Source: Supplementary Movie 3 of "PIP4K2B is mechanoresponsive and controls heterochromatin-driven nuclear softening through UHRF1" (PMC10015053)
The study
The authors use hTERT-RPE1 cells, a human epithelial cell line, to ask whether PIP4K2B, an enzyme that phosphorylates the lipid PtdIns5P, has a role in how cells respond to the mechanics of their substrate. They silence it with short hairpin RNAs (sh).

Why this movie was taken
It is part of the 2D motility assay. Sparse living cells on fibronectin-coated glass are filmed in transmitted light (grey). Nuclei are stained with NucBlue (probably the blue signal) and tracked by software; the thin coloured lines appear to be the nuclear tracks. The conditions are Sh-Control and four hairpins, Sh-PIP4K2B#1 to #4, one representative field each. They seem to play one after another, with the clock probably restarting each time; the order is presumably that of the legend. The methods state an image every 10 min for 18 h. The printed clock runs from 00:00 to 16:00; it is labelled min, but the legend says h:min. Scale bar 150 µm.

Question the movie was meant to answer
Does silencing PIP4K2B affect how single cells move on a flat surface, and do the different hairpins agree?

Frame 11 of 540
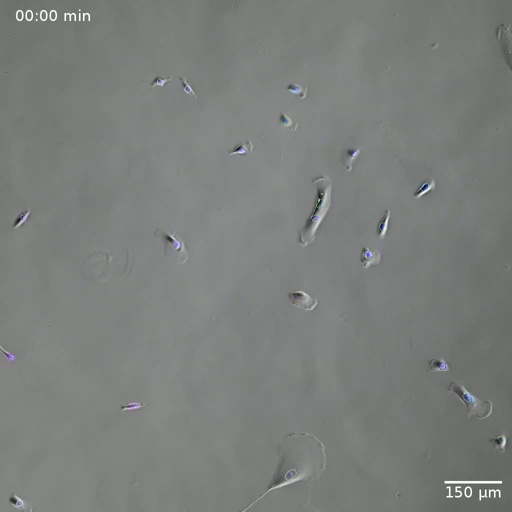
These are hTERT-RPE1 cells crawling alone on fibronectin, a matrix protein they grip through integrins. In such cells generally, Rac- and Arp2/3-driven actin growth pushes out a flat lamellipodium, new adhesions anchor it, and myosin II contraction pulls the nucleus and rear forward. PIP4K2B converts PtdIns5P to PtdIns(4,5)P2, so losing it could alter either lipid pool and, through them, adhesion, contractility or mechanical signalling. The experiment asks whether its silencing changes how far and how persistently cells travel. The NucBlue-stained nucleus stands in for each cell's position.

At time zero in the control field (the title card reads sh-Ctrl), the cells are attached and mostly well separated, so few contacts should steer them. Many are already polarised: several have a ruffled, curved edge on one side of the nucleus, while others are narrow spindles. One very large cell spreads a broad fan ahead of its nucleus and trails a long, thin tail, which suggests a rear still adhered to the fibronectin. An elongated cell body has protrusive edges at both ends and seems to hold two nuclei; it could be binucleate or two closely apposed cells. Nuclei are outlined but no tracks have built up, so shape hints at direction while speed remains unknown.

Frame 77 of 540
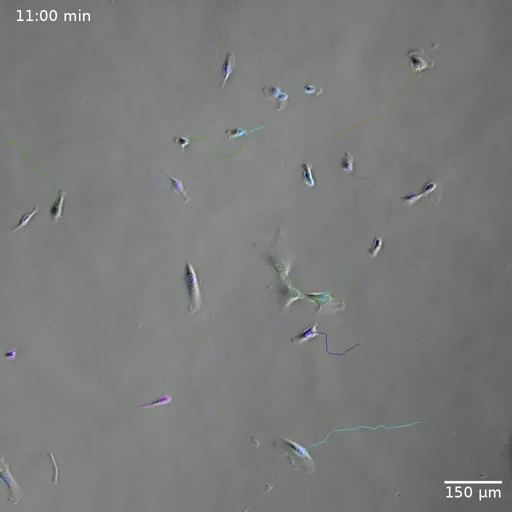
The control cells now show how varied RPE1 motility is: several travel hundreds of micrometres in these 11 hours, while a spindle cell and a small compact cell hardly leave their places. The large fan-shaped cell reshapes into a crescent with one broad leading edge while its thin tail is still attached; the tail is gone by 02:30, and the cell has covered about 310 µm by 03:40. Myosin-driven retraction probably kept pace with protrusion once the rear no longer held. It meets a cell crossing the other way, which keeps its heading, so that contact causes no lasting reversal. Others turn sharply, probably as new lamellipodia replace old ones.

Division is frequent. Cells round up at about 02:30, 07:30 and 07:50, and each is replaced within an hour or so by two sisters that crawl apart; another that rounds near 09:10 probably divides too.

Contacts also form: three central cells stay joined by thin extensions, and two travellers run into each other near 10:30 and lie overlapped at 11:00. The two-nucleus body splits by 01:00, favouring two apposed cells. Tracks retain only recent hours, so their length reports recent speed.

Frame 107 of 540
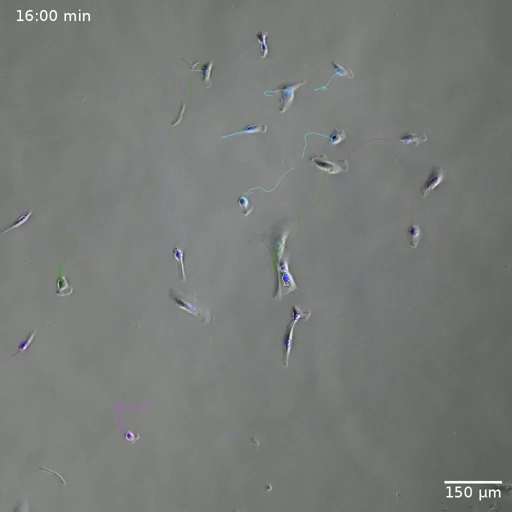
The control cells now show divisions and brief contacts shaping their motion, alongside migration. A cell below the central trio rounds up at 13:30, as mitotic cells do when they loosen their adhesions; it respreads into an elongated body with two nuclei, which are drawing apart at 16:00. A second cell near the top rounds at about 15:20, pinches into two by 15:50, and the sisters are already stretching apart at 16:00. Higher up, the two travellers that had collided and overlapped pull into a dumbbell, part soon after 12:40 and lie about 300 µm apart by the end, so their contact was transient.

The central trio shows contact acting as a tether. Its upper cell crawls outward while its link thins, breaks free near 14:30 and covers about 140 µm in the last 1 h 30 min, against about 90 µm in the 1 h 40 min before. The opposite cell is joined by an incoming small cell, then from about 14:40 ends up back against the middle one, through tether contraction or a repolarised front. The spindle cell near the edge still barely moves, but the small compact cell has elongated and shifted slightly.

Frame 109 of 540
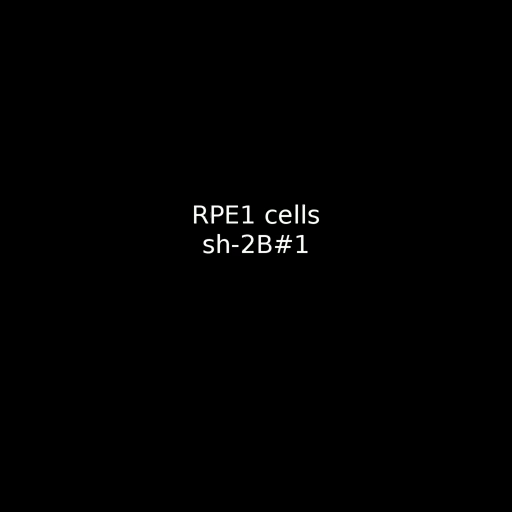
The control cells finish still remodelling their fronts before the sequence moves on to the first PIP4K2B hairpin. In the last 10 minutes, the upper of the two sisters below the trio gathers its split, two-lobed edge into a single lobe and moves about 15 µm away, bending the body that still joins them. The younger sister pair near the top keeps stretching apart. The cell that broke free from the central trio draws in its broad edge on one side while its opposite end extends and ruffles. It may be starting to reverse, since competing protrusions can replace one another within minutes, but a single interval cannot settle that. Most other cells barely move.

No silenced cell is visible yet, so this says nothing about the kinase's role. The control sets a varied baseline: fast and nearly stationary cells, sharp turns, contacts and divisions. A hairpin effect would have to shift the whole population, ideally across all four hairpins, to stand out.

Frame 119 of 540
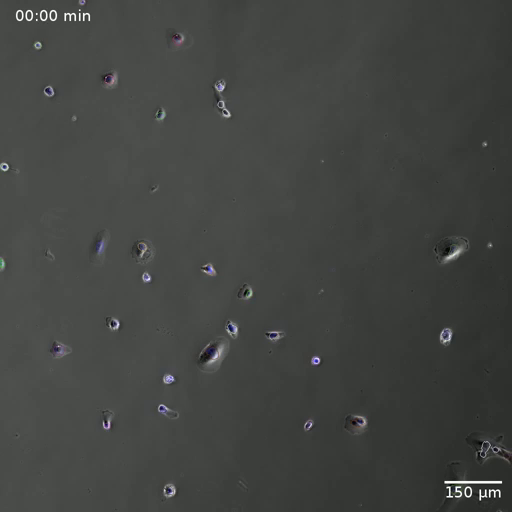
The first PIP4K2B-silenced population (the title card names sh-2B#1) starts with most cells small and compact, many only about 25-40 µm across with bright, thick-looking rims, so they have spread little over the fibronectin. A few spread more: one near the centre forms a smooth oval about 100 µm long, and another has a ruffled margin all round its nucleus, as cells do before one front dominates. Polarity is not abolished, since several small cells hold the nucleus at one end and a thin lamella at the other.

Less PtdIns(4,5)P2, more PtdIns5P, or both could weaken integrin adhesion or the actin growth and contractility that flatten a cell, which would fit this compactness. Recent plating, or stress or death in some cells, could look the same, and this is one field with one hairpin. Only a few cells touch, and with no tracks yet, speed and persistence remain unknown. Whether compact cells spread and travel over the coming hours should help separate delay from a lasting defect.

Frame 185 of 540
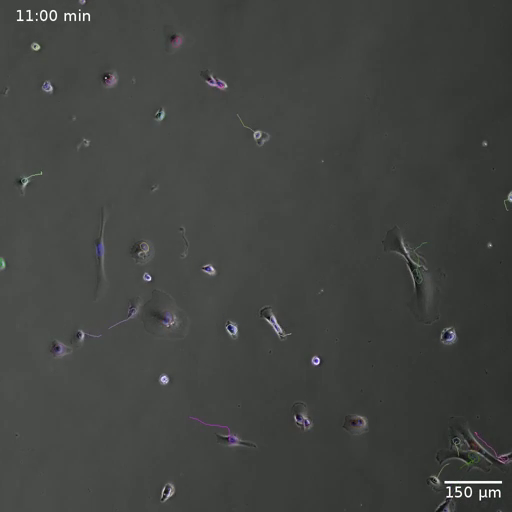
The PIP4K2B-silenced population splits into movers and cells that stay put: over 11 hours about 15 compact cells neither spread much nor shift more than roughly 20 µm. That weakens the recent-plating explanation and favours a lasting block in adhesion or protrusion, although sick or dead cells remain possible.

The motility machinery can still work. Two small cells keep a lamella ahead of the nucleus and travel some 300-400 µm net, so compactness alone does not prevent migration. The central oval cell makes a fan and moves about 150 µm, mostly by 05:30, then slows and flattens into a broad sheet. A spindle cell lengthens to about 240 µm with its nucleus in place, as if opposing ends balance.

Movers also run into stayers: one climbs onto a compact cell by about 07:00, and a long traveller reaches another near 10:10. One mover leaves the upper group, returns by 09:10 and leaves again. A cell rounds from about 04:30 to 07:00, re-elongates, and is a linked pair by 09:10 that separates, probably after division, though the rounding is long for mitosis. Control had more striking travellers, but one hairpin and unmatched fields cannot establish a defect.

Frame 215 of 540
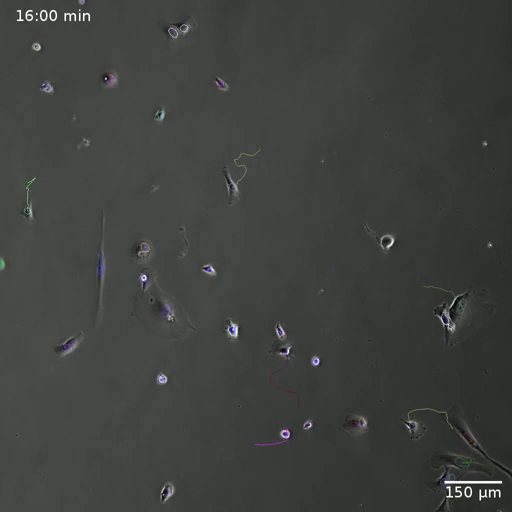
The PIP4K2B-silenced cells keep the movers-and-stayers split to 16:00. Three close or linked pairs each separate into one cell that crawls off behind a broad lamella and one compact cell that stays. In at least two of them the mover had earlier crawled up to a resident compact cell, so these are partings after contact rather than sister separations; the difference existed before they touched and could reflect uneven silencing, health or polarity. The movers soon meet other cells: one curves about 180 µm away to the edge of another compact cell, one turns back onto a different compact cell, and the third joins a spread cell near the top.

The large cell's link to its upper lobe thins and breaks near 14:20. Its nucleus goes with the main body, while the lobe, drawn out of the same cell, rounds up without visible nuclear stain, so it is most likely a shed fragment. The main body meets a compact stayer, which then elongates and ruffles, so my earlier "lasting block" does not hold for every compact cell.

A long-travelling mover rounds at about 15:40, perhaps for mitosis or from detachment. Most other compact cells stay put.

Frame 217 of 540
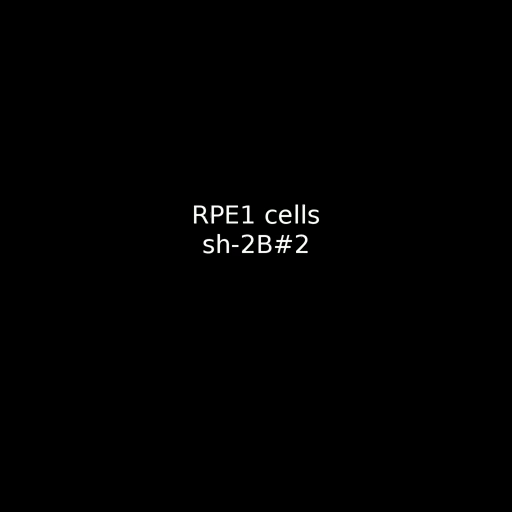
The long-travelling PIP4K2B-silenced cell that had rounded up appears to divide: in 10 minutes its single round body becomes two small round ones side by side, each with its own NucBlue signal, about half an hour after it rounded. That timing and the two stained nuclei favour mitosis over the detachment I left open, although the sequence ends before the pair respreads. If it is a division, a cell carrying this hairpin can both travel and divide, though its own degree of silencing is unknown.

Ruffling also continues. The mover that had curved away to a second compact cell broadens its lamella on one side while its nucleus shifts slightly toward that cell. The mover that turned back still sits on its compact neighbour, and their joint margin ruffles. A third mover, in the upper part of the field, draws in its pointed extension. The rounded lobe without nuclear stain changes outline too, so its cortex may still be contractile. Most stayers do not move.

The second hairpin, sh-2B#2, comes next, but no cells are visible yet. Many compact, stationary cells there would make a PIP4K2B effect more likely than an off-target one.

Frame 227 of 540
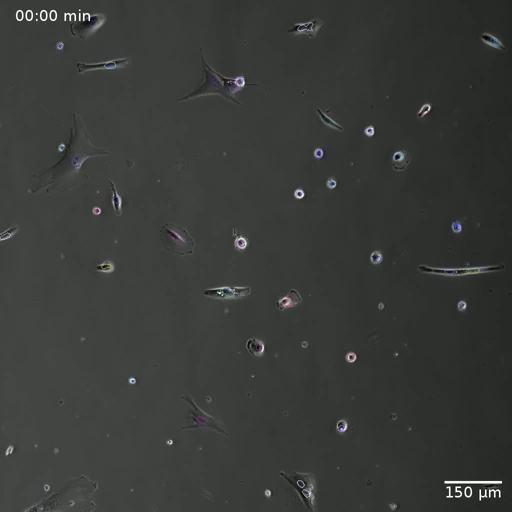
The second PIP4K2B-silenced population also contains many cells that have barely spread: about a dozen are round, refractile bodies roughly 20-30 µm across, most with NucBlue signal. With two hairpins now showing poorly spread cells, a shared effect on adhesion or protrusion becomes more plausible than an off-target one. These cells look rounder than the compact cells under the first hairpin, though, so recent plating, detachment or death must still be considered. They are too numerous for all to be in mitosis.

Spreading is not abolished. A large cell reaches about 200 µm across with a broad sheet and pointed corners, an oval cell has a thin margin all round its nucleus, and two small cells carry a crescent-shaped lamella on one side. A very slender body about 220 µm long has two outlined nuclei, so it is either binucleate or two cells end to end.

No tracks have built up, so motility is unknown. Whether the round cells flatten, crawl or stay inert should help separate delayed spreading from a lasting defect or death.

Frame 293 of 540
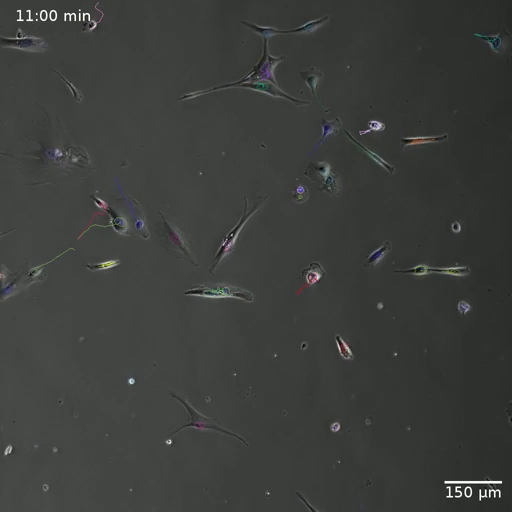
The second PIP4K2B-silenced population was often late to spread rather than unable to: within 11 hours more than half of the round cells flatten or elongate, some by 01:50. That weakens my reading of the initial roundness as a shared adhesion defect and favours recent plating or delayed spreading. Death remains possible for the few that stay compact.

Spreading is often unstable. One cell elongates, rounds at 03:40, then re-extends into a spindle about 240 µm long. Another alternates between round and elongated forms, perhaps because new adhesions fail to hold against contraction.

Contact repeatedly decides movement. The slender two-nucleus body pulls into two cells joined by a thin thread by about 02:10; then, from 03:40 to 04:50, one cell's far end lets go and it is drawn about 95 µm back to its partner, as if the thread carried tension. A crescent-fronted cell crawls up to an elongated body and settles along it by about 07:30. Another carries its lamella about 130 µm by 05:30 and meets a still-round neighbour, which then spreads into a joined pair. Several spindles and the three-armed cell near the bottom instead lengthen around nearly stationary nuclei, probably because opposing ends balance.

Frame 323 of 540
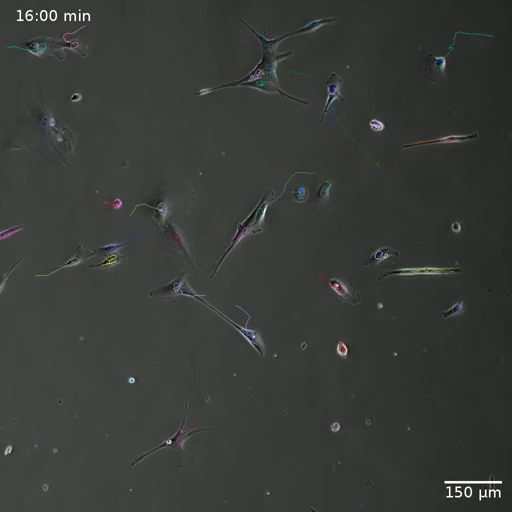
The second PIP4K2B-silenced population now moves largely through contacts. An elongated body with two nuclei stretches into a dumbbell between 11:50 and 13:30, its ends crawling apart until the nuclei lie about 230 µm apart, joined by a thin strand. A crawling cell had settled along this body at about 07:30 and no rounding is seen, so these are most likely two adherent cells parting rather than sisters of a fresh division.

A cell leaving a small pair rounds at 13:30, touches the tip of a stationary spindle, then elongates and slides along it, probably using its neighbour as a guide. Between 13:30 and 15:10 another spindle's far end lets go and its body is drawn about 150 µm to the cell at its other tip, probably by stored myosin tension, as the slender pair did earlier.

The three-armed cell, previously fixed, withdraws an arm and shifts about 50 µm. One formerly elongated cell stays round from 13:30, long for mitosis, so detachment or death is plausible. Several compact cells still do not move.

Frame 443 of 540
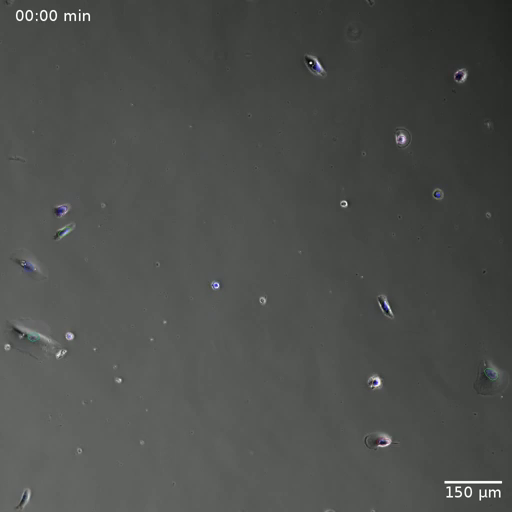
The third PIP4K2B-silenced population (sh-2B#3) plays through here and gives the same mixture of movers and stayers. Several compact cells and short spindles keep their places for 16 hours, and one cell stays round until about 10:00 before it spreads, so spreading can be late. Two long cells stretch between neighbours while their nuclei hardly shift, and a multicellular cluster near the centre keeps linking and parting. Yet one cell leaves its partner behind a broad lamella and travels more than 500 µm net, and another leaves the cluster and covers more than 400 µm, as far as control travellers, so neither hairpin nor culture abolishes migration. Over two hours a typical cell still shifts only about 10 µm, against roughly 35-45 µm in control.

The fourth hairpin (sh-2B#4) then opens with few, small cells: several are round at about 25-40 µm, others short spindles about 50-80 µm long. Protrusion is present, since one small cell has a crescent lamella, another spreads a rounded front with a thin tail, and a fan-shaped cell near the edge reaches about 90 µm. Sparse cells should be steered less by contact. Slower spreading could be shared by the hairpins, but plating time or viability would look the same.

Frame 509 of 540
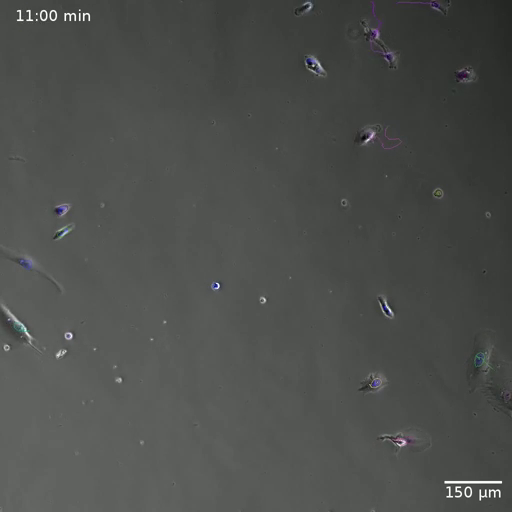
The fourth PIP4K2B-silenced population again splits. About seven compact cells stay within a few micrometres for 11 hours, and the short spindles barely change outline. Living RPE1 cells usually ruffle, so death or damage is a serious alternative to a motility defect in these. If tracked, dead cells would lower average speed without reporting on the kinase.

The active cells protrude but rarely hold a heading. The crescent-fronted cell climbs about 75 µm, doubles back and turns sideways, ending about 85 µm away. The edge fan reverses repeatedly and stays near its starting point; one reversal follows its approach to an incoming cell, so contact repulsion may contribute. Another cell flips its front by 01:50, yet its branched rear holds and its nucleus gains only about 50 µm, probably because rear adhesions resist contraction.

Division also continues: a cell crawling in at the top rounds up by about 03:00, pinches into two stained bodies near 03:30, and the sisters respread and part while staying linked. One round cell extends short projections only by 11:00, showing delayed spreading. Another lengthens beyond 200 µm around a nearly stationary nucleus.

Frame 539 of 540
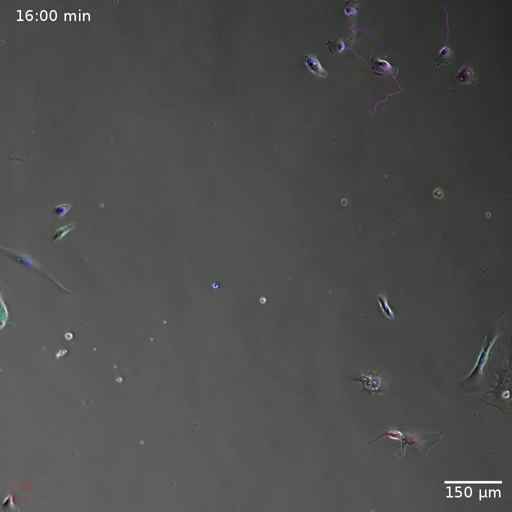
The PIP4K2B-silenced cells of the fourth hairpin show that their movers can sometimes hold a heading, which qualifies my "rarely". The crescent-fronted cell keeps its lamella ahead of the nucleus and climbs roughly 130 µm by 13:30, approaching the lower of the two linked sisters at 12:40. It veers aside and stretches into a spindle; its nucleus then jumps about 80 µm between 14:20 and 15:10, probably as the trailing end releases. The lower sister also crawls away, consistent with contact repulsion. Another cell descends about 120 µm, but one entering at the lower corner loops back within hours.

Elsewhere protrusion does not become travel: the edge fan narrows into a spindle around a nearly fixed nucleus, and the branched cell draws out into a compact bright body and a flat fan, apparently with a nucleus in each, so it may be two cells. The late-spreading round cell turns rough and granular, which could be stress. One spindle does withdraw its tail and leave.

The compact stayers remain inert to 16:00. A typical cell here shifts only about 2-5 µm in two hours, against about 35-45 µm in control. Reduced motility is therefore likely under this hairpin, but viability, plating and uneven knockdown remain unresolved.

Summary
RPE1 cells crawl by pushing out a lamellipodium, gripping fibronectin, and pulling the nucleus and rear forward. In the control, many cells are already polarised at 00:00. The large fan-shaped cell loses its tail by 02:30 and travels about 310 µm by 03:40, other cells turn sharply, colliding cells part again, and at least five cells divide. Under sh-2B#1, about 15 compact cells shift no more than about 20 µm over 11 hours, although two small cells travel 300-400 µm and one traveller divides at the end. Under sh-2B#2, more than half of the initially round cells flatten or elongate by 11:00, but several stretch around nearly stationary nuclei, and contacts shape much of the movement. Under sh-2B#3, stayers and stretched spindles share the field with movers that cover more than 400-500 µm. Under sh-2B#4, compact cells stay inert to 16:00, one cell divides near 03:30, and movers reverse or, later, hold a heading for about 130 µm. PIP4K2B-silenced cells can therefore still protrude, migrate and divide, but in many of them protrusion does not become sustained travel.

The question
The movie answers this in direction. Silencing goes with less movement in all four fields: in two hours a typical control cell shifts about 35-45 µm, against roughly 2-3 µm under #1, 3-14 µm under #2, 8-13 µm under #3 and 2-5 µm under #4 (ranges depend on how strictly objects without nuclear signal are excluded). Cells shifting under 10 µm make up about 20-30% in control and 45-75% under the hairpins. The hairpins agree on a mix of movers and stayers but not in detail: inert compact cells dominate #1 and #4, late spreading and contacts #2, and #3 keeps the best travellers. Each condition is one field, these are outline tracks rather than the authors' nuclear tracks, and viability, plating and knockdown are unknown. Speed and persistence of living, isolated cells across replicates would be needed.

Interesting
First, several silenced spindles lengthen past 200 µm around nearly fixed nuclei (sh-2B#2 by 11:00; sh-2B#4; similar long cells under #3). Rear release or front dominance may fail. I am moderately confident of the behaviour but not that silencing causes it, since a control spindle also stayed put. Paxillin imaging, traction microscopy and rescue with hairpin-resistant wild-type or kinase-dead PIP4K2B would test it.

Second, sh-2B#1 movers repeatedly crawl up to compact stayers, overlap them for hours and leave again, while the stayers hardly move. The two behaviours coexist before contact, so uneven silencing or poor health of the stayers may explain them; I am confident of the encounters, not of the cause. A knockdown reporter, a viability dye and a Rac activity sensor would separate these.

Third, linked sh-2B#2 cells twice recoil toward a neighbour when a far end releases: about 95 µm from 03:40 to 04:50 and about 150 µm from 13:30 to 15:10. The links may transmit stored tension; my confidence is moderate, and a control tether also drew two cells together, so this need not depend on silencing. Laser cutting of the link, myosin inhibition and N-cadherin imaging could test this.

